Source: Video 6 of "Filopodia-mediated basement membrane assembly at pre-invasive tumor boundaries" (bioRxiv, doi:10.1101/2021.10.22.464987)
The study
The authors use MCF10DCIS.com human breast cancer cells, which form tumours resembling ductal carcinoma in situ (DCIS) in immunocompromised mice. They compare control cells (shCTRL) with cells in which MYO10 is silenced (shMYO10), in culture and in xenografts.

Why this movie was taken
It is part of the single-cell tracking in living tumours. GFP-positive shCTRL cells were injected under the skin together with non-GFP shMYO10 cells and filmed by two-photon intravital microscopy through a skin flap, 34 days after injection. Green is taken to be GFP (shCTRL cells). The magenta channel is not identified in the caption: both lines carry lifeact-mRFP (F-actin), and collagen I second-harmonic signal was also collected, so it could be either, though mRFP seems likely. Single panel, 3D view with a grid box. One frame every 5 min, stated duration 3 h 20 min; the printed clock (0 to 38 s) appears to count frames, not real time. Scale bar 30 µm.

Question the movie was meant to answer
How do the GFP-labelled cells behave in the tumour over a few hours, and do any change position?

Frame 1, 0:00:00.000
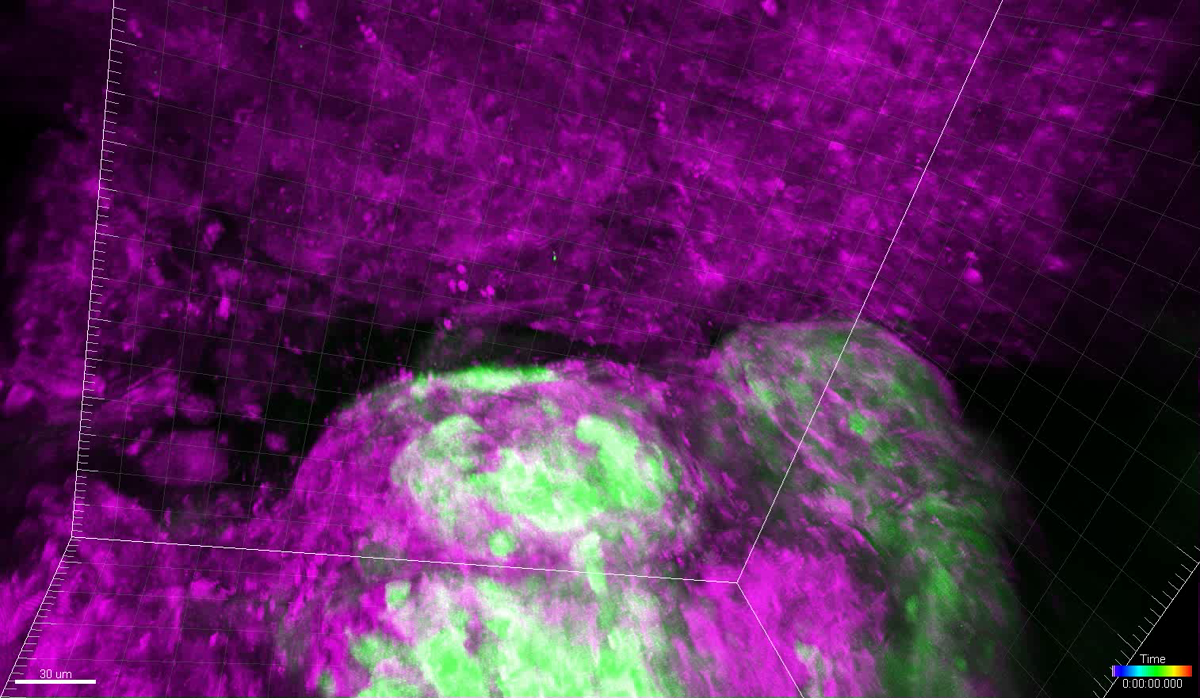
Human DCIS-like breast cancer cells have built solid, rounded nests beneath the mouse skin, embedded in host stroma. In this model, nests can be enclosed by basement membrane and a collagen-rich matrix, and cell movement depends on neighbour adhesion, actin-driven protrusion and how open that boundary is. MYO10 is a motor known from other work to travel to filopodial tips, where it tethers integrins and helps talin activate them rather than delivering them there [PMC8456781], so that protrusions can probe the matrix. The tumour mixes GFP-positive control cells, which keep MYO10, with unlabelled MYO10-silenced cells, so the movie asks whether the controls stay put or exchange places over about three hours.

At the start, control cells occupy compact domains rather than being scattered evenly: one lobe holds a dense GFP-rich cluster roughly 100 µm across, with another abutting it. In the neighbouring lobe GFP is weaker and patchier, with cell-sized spots among elongated streaks of the second signal. A companion tile scan of the same cell mix labels that second channel as Lifeact in all tumour cells, so the streaks are probably F-actin in stretched cells, although collagen is not excluded here and GFP-negative areas cannot simply be called MYO10-silenced cells. The clustering probably reflects clonal growth or preferential adhesion. The lobes' smooth outer contours suggest confined nests without obvious invasive strands, but one frame cannot reveal motility.

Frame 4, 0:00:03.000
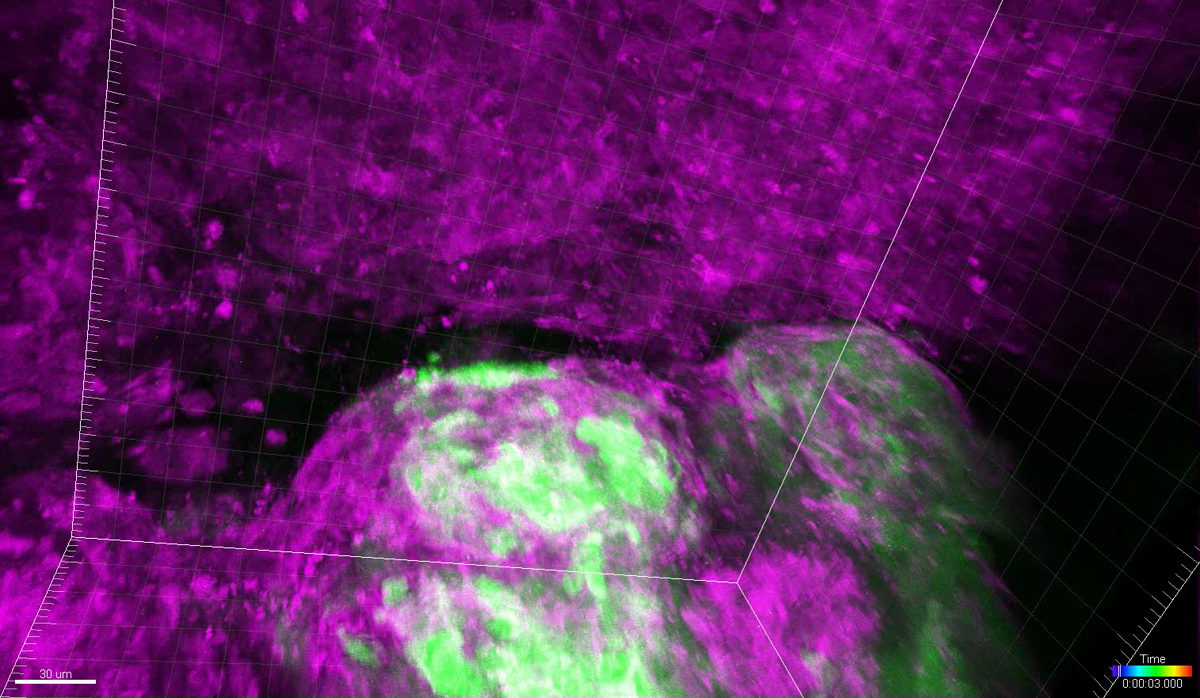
Over about 15 real minutes, the control cells hold their place as a group: the GFP-rich domain keeps its outline within the nest and its border with the abutting GFP-rich region. This fits cells held by their neighbours and a confining boundary, although slow crawling of a few µm would be hard to detect this early.

Inside that domain, the GFP pattern changes gradually across all three intervals, while the spots in the neighbouring lobe fade step by step and tissue enters at the margin of the imaged volume. Unlabelled bodies in the gap beside the nest also shift together by about 3 to 4 µm. So many parts changing together suggests that the living tissue is settling, perhaps through relaxation of the flap, and exposing slightly different layers, rather than each cell migrating or losing GFP. Small GFP-positive bodies now lie just outside the cap of the nest. They could be protrusions, fragments or newly exposed cells, so they are not yet evidence of escape.

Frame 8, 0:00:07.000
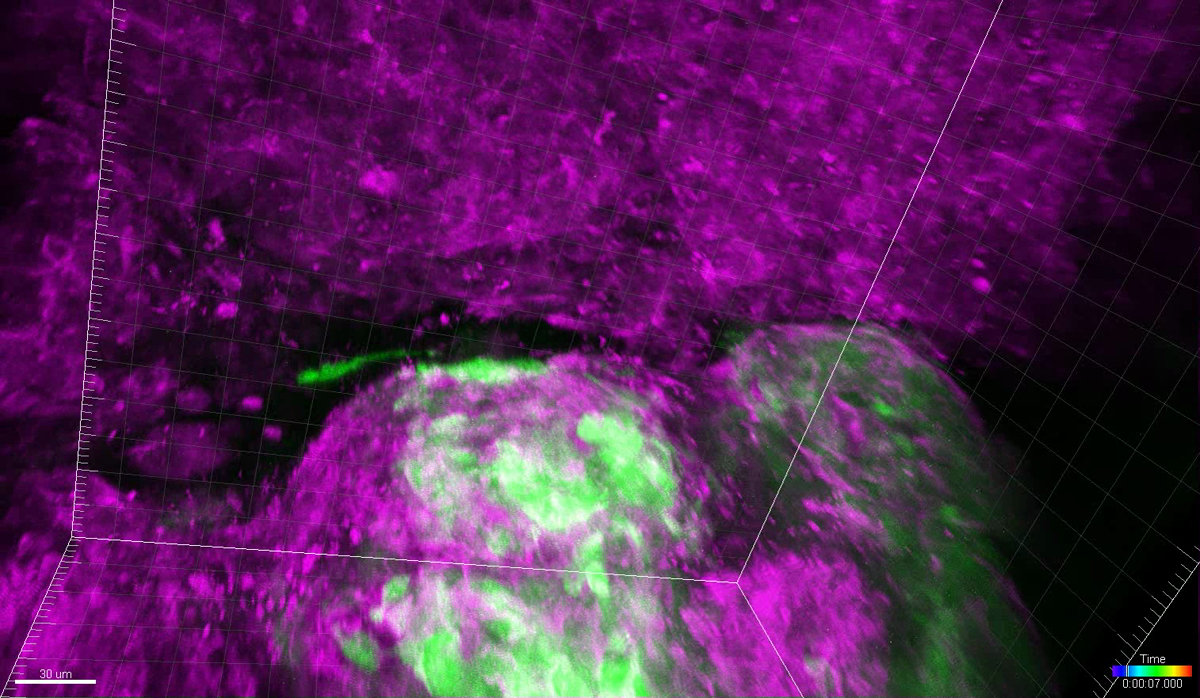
A control cell, or a large protrusion from one, appears to be leaving the cap of the nest and extending into the gap beside it. The small GFP-positive body noted earlier outside the cap now looks like the start of this event: it stays in place as an anchor while the tip draws away from it. Over 20 real minutes the tip advances roughly 45 µm, at first 12 to 15 µm per 5 min and about half that in the last step. Neighbouring bodies in the gap shift by only about 1 µm, so tissue drift cannot explain it.

The leading part is about 5 to 7 µm thick, far too broad and long for a single filopodium, and a thin, beaded strand trails toward the cap. The amount of visible GFP grows steeply as the body lengthens, as if material were feeding in from one spot at the cap. This probably reflects a cell squeezing out along the gap while its rear stays tethered, though a long protrusion, a cell rising from depth or a GFP-carrying host cell remains possible. The peak of about 3 µm/min is fast for a carcinoma cell (breast carcinoma cells crawl at about 1.2 µm/min along fibres in culture [PMC8234170]), but a stretching tip can outpace the cell body. Little resistance or a guiding surface would help. MYO10 action itself is not visible.

The control cells inside the nest stay packed together.

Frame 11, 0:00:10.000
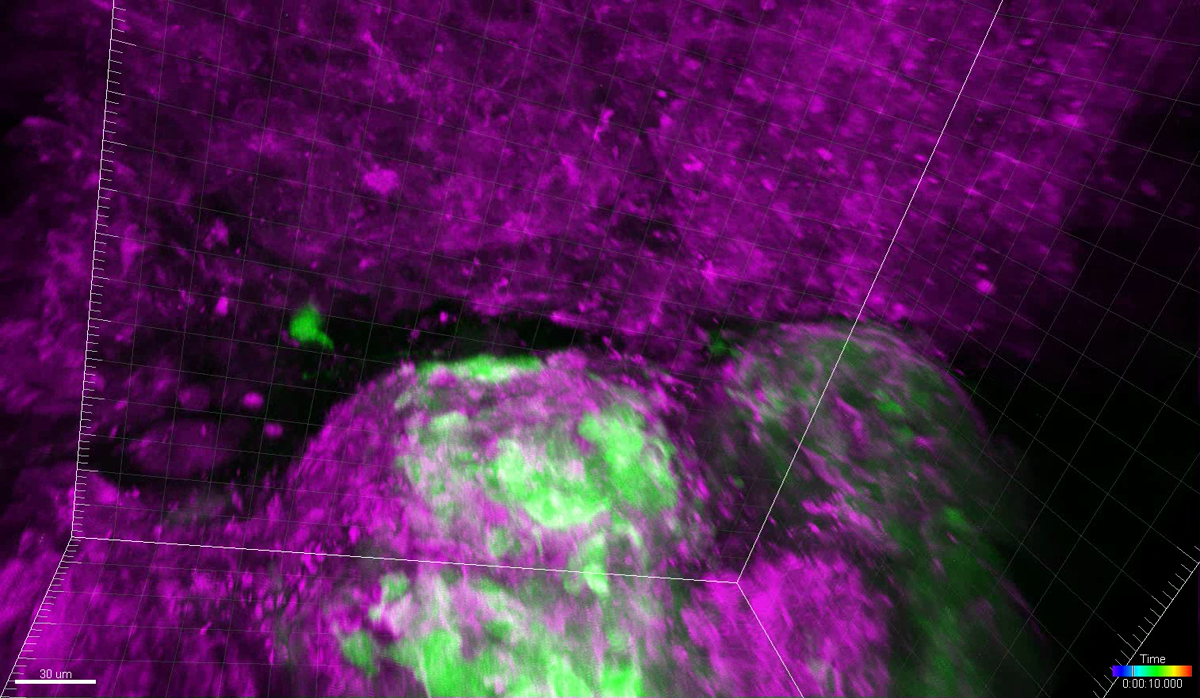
The GFP-positive body is now separate from the nest: it has let go of the cap, turned and drawn itself into a compact cell. This weakens the earlier idea of a long protrusion still attached to a cell in the nest. Within 5 min it forks, one arm at the old tip and a new arm pointing away from the nest. By 10 min its mass has gathered about 20 µm away, at the new arm, leaving only faint specks where the old arm was. It then hardly moves for 5 min, while its short tail shrinks.

Such a sequence fits a cell testing two routes, then withdrawing the losing arm and its rear, probably by actomyosin contraction. The change from thin to rounded suggests weak adhesion and flexible, amoeboid-like movement, though part of it could be the cell turning in depth. A host phagocyte carrying tumour GFP remains plausible.

The packed control cells keep their places, so this motility belongs to one cell, not the nest.

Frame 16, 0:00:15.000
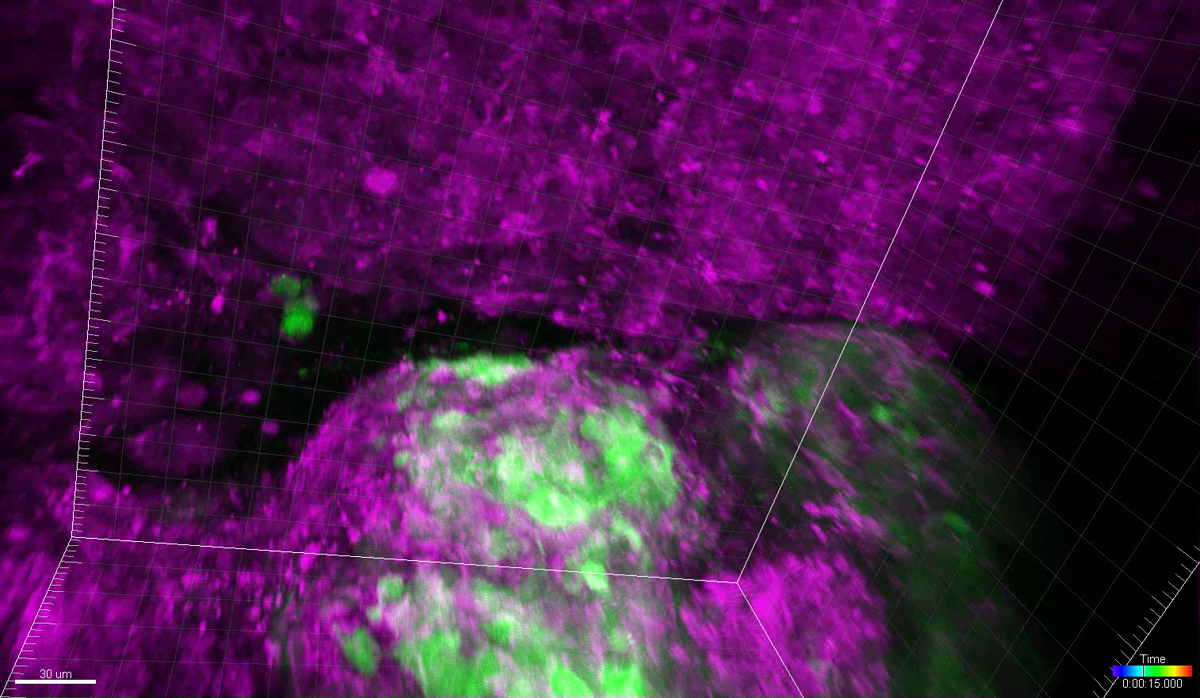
The detached GFP-positive cell pauses, then pushes out a new front pointing farther from the nest. Within the first 5 min its tail is drawn in, leaving a rounded body about 10 to 12 µm across. That body shifts only a few µm over the whole interval. A paler extension builds on the side away from the nest, and in the last 10 min it becomes a distinct lobe joined by a narrower neck, then bends and broadens sideways. The cell now spans roughly 20 to 25 µm.

This retract, pause and re-extend cycle suggests the cell keeps its polarity without a lasting tail. The blunt lobe fits a bleb or broad actin-driven protrusion, perhaps searching for a path, more than a filopodium. Division is less likely given the unequal lobes, but not excluded, and a host phagocyte remains possible. A speck of GFP stays behind toward the nest, probably shed material.

The packed control cells again hold position.

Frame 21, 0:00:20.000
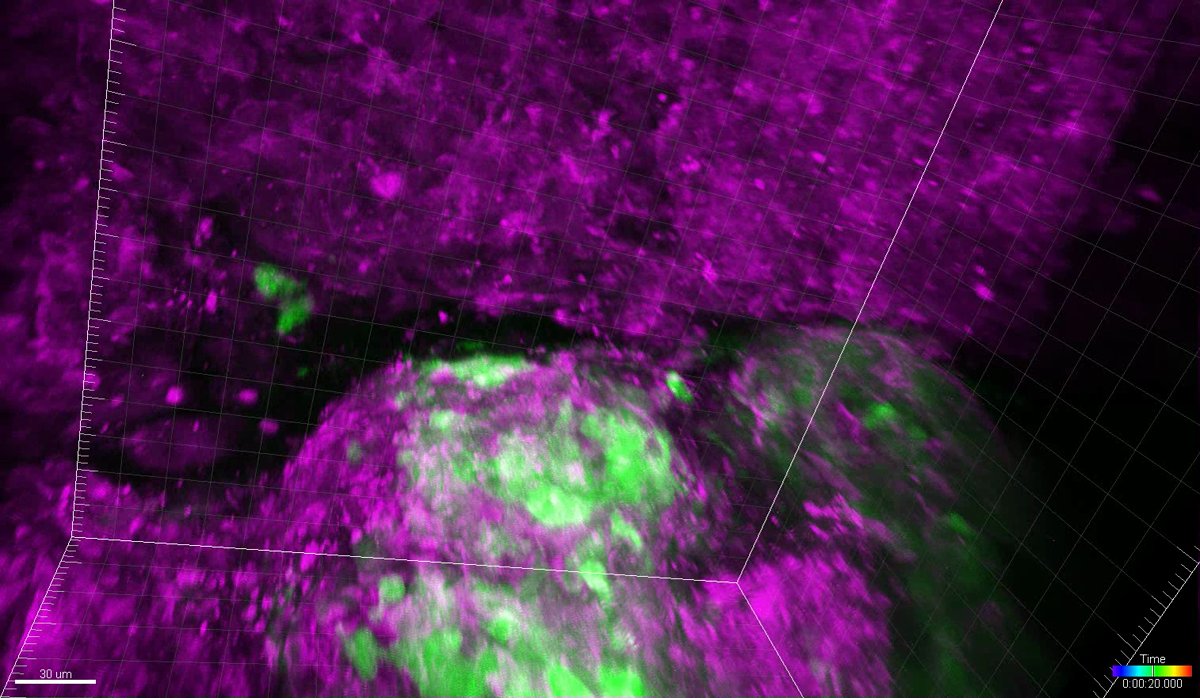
The detached GFP-positive cell is shifting its bulk toward the front it built away from the nest. The forward lobe thickens and brightens, and its far edge advances roughly 5 to 7 µm, mostly in the first 10 min. The rear body narrows but moves only a couple of µm. The neck persists and the lobes never separate, which favours one cell moving forward over division. Probably the rear contracts and pushes cytoplasm into the front, perhaps while something dense slows the neck. The shed speck holds its place, so drift alone cannot explain the advance.

At the last time point, a GFP-positive body about 10 µm long appears in the cleft between the nest and the neighbouring lobe. It could be a second motile cell surfacing from depth, but one frame cannot show where it came from.

Fainter GFP spots appear on the nest's flank just as an unlabelled body in the gap brightens, suggesting a small depth shift. The packed control cells stay put.

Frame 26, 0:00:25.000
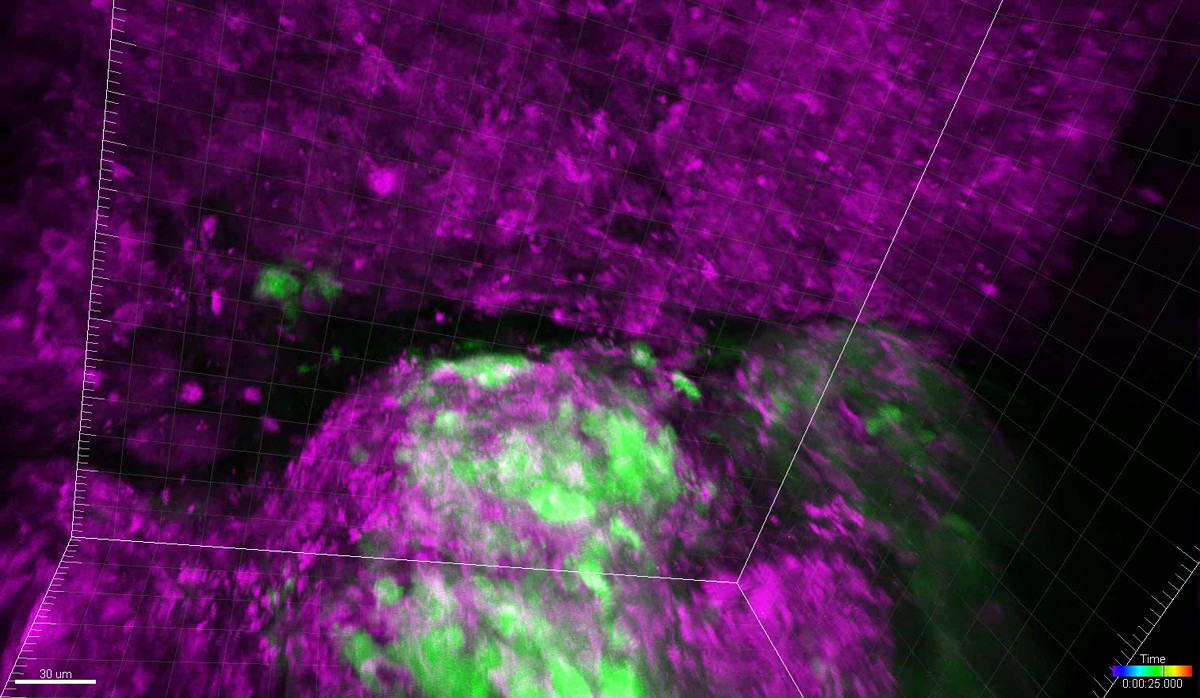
The detached GFP-positive cell abandons its steady advance and reorganises. A pale lobe appears at its side within 5 min, weakens, then returns as the old rear body collapses between about 10 and 15 min, leaving only a faint remnant. The front body barely moves, while the new lobe settles roughly 15 µm to its side, parallel to the nest cap. Perhaps the cell is retracting one end and pushing cytoplasm into a competing protrusion, another case of testing routes. However, the new lobe holds well under half of the GFP signal lost from the rear, and the bridge is faint, so movement in depth or a second cell arriving could contribute.

In the last 5 to 10 min a new GFP-positive fleck about 4 µm long appears in the gap between this cell and the nest, roughly 13 µm from the shed speck. It could be the tip of another cell or shed material.

The GFP-positive body in the cleft persists, so it was not a one-frame flicker. It becomes a beaded chain toward the nest cap, then two bodies about 20 µm apart. This suggests a second stretching motile cell, or two neighbours, but its source remains hidden.

The packed control cells keep their places, so visible motility remains confined to the nest's margins and the gap.

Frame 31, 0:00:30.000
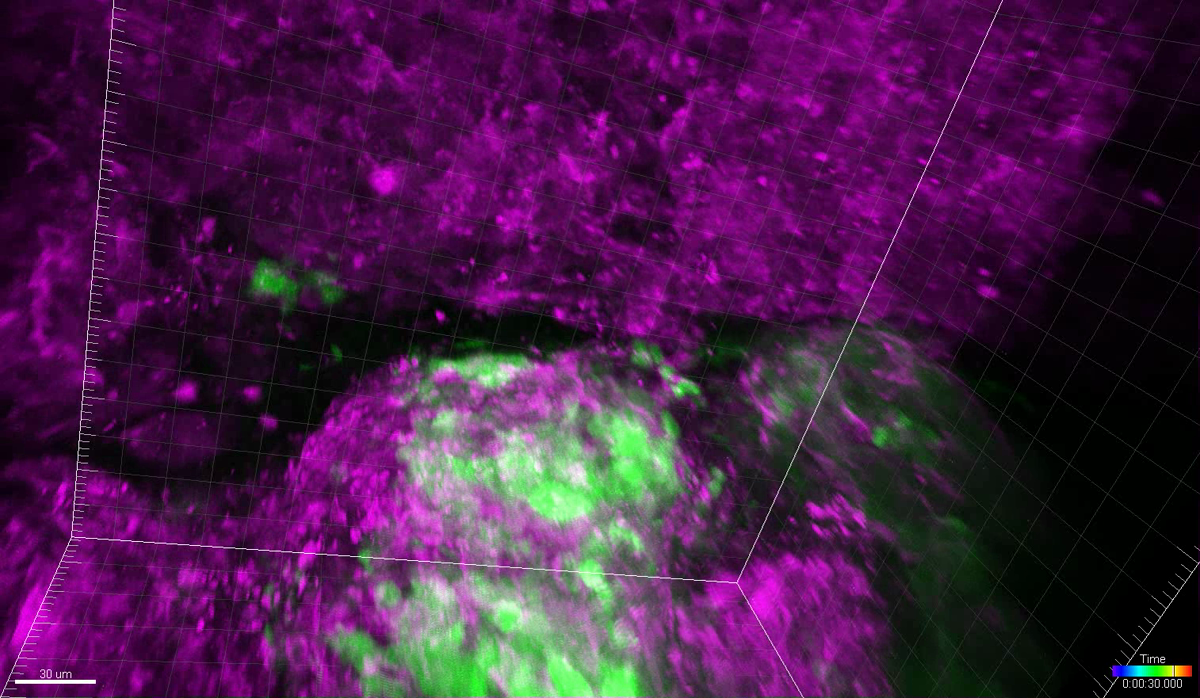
The detached GFP-positive cell has stalled. Over 25 real minutes its brighter body and the paler lobe beside it stay about 15 to 20 µm apart, and any displacement is only a couple of µm, no more than the shift of an unlabelled body in the same gap. Only the small tail below the bright body thins. Neither end wins, so the cell may be caught between two competing protrusions or held by local adhesion or confinement. However, because the lobes neither merge nor exchange bulk, two neighbouring cells now look more plausible than before. Nearer the nest, the old shed speck fades while the newer fleck persists.

In the cleft, the second GFP-positive pair stays by the nest cap. The outer body rounds and splits into smaller beads, which by the end nearly bridge the pair, with shifts of only a few µm. This fits local shape change better than migration, though its source remains hidden.

On the nest flank facing the cleft, a GFP-positive spindle lengthens from about 12 to 17 µm, and a second GFP-positive body lower on that flank enlarges and brightens. Nearby GFP spots do not brighten with them, so a uniform depth shift is unlikely. Control cells at the nest edge may be stretching along the boundary or turning into view.

The GFP-rich domains inside the nest hold position.

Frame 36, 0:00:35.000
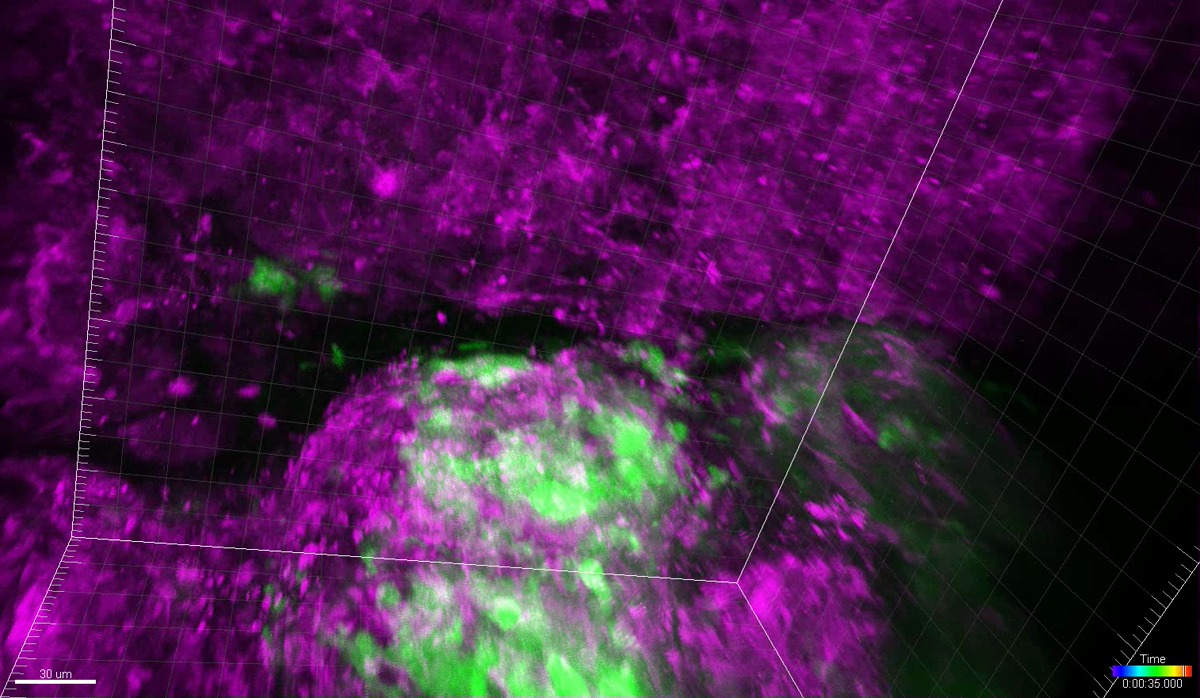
The second GFP-positive pair, in the cleft beside the nest cap, is pulling together. Over 25 real minutes the beaded outer body turns and stretches along the nest edge by about 10 minutes, then dims and draws in roughly 5 µm toward its inner partner, leaving a nearly continuous strand about 28 µm long. Retraction of an extended part toward the main body would explain this, and it makes one stretched cell somewhat more likely than two neighbours, though the abrupt dimming could also mean that the outer part moved in depth.

The flank beside it changes too. The GFP-positive spindle on the nest edge shows a pale bulge into the cleft at about 10 min and is gone 5 min later. By the end, a compact GFP-positive body about 9 µm long stands at that edge. A boundary cell may have retracted and rounded up there, although continuity through the dim frames is uncertain.

The detached GFP-positive pair in the gap remains stalled, with its two lobes still 15 to 20 µm apart and only their edges changing shape. A pause now lasting close to an hour, after such fast early movement, points to intermittent motility, probably limited by adhesion, confinement or lost polarity. The newer fleck between this pair and the nest nearly doubles its signal without moving, while the older shed speck stays faint. The GFP-rich domains inside the nest keep their places.

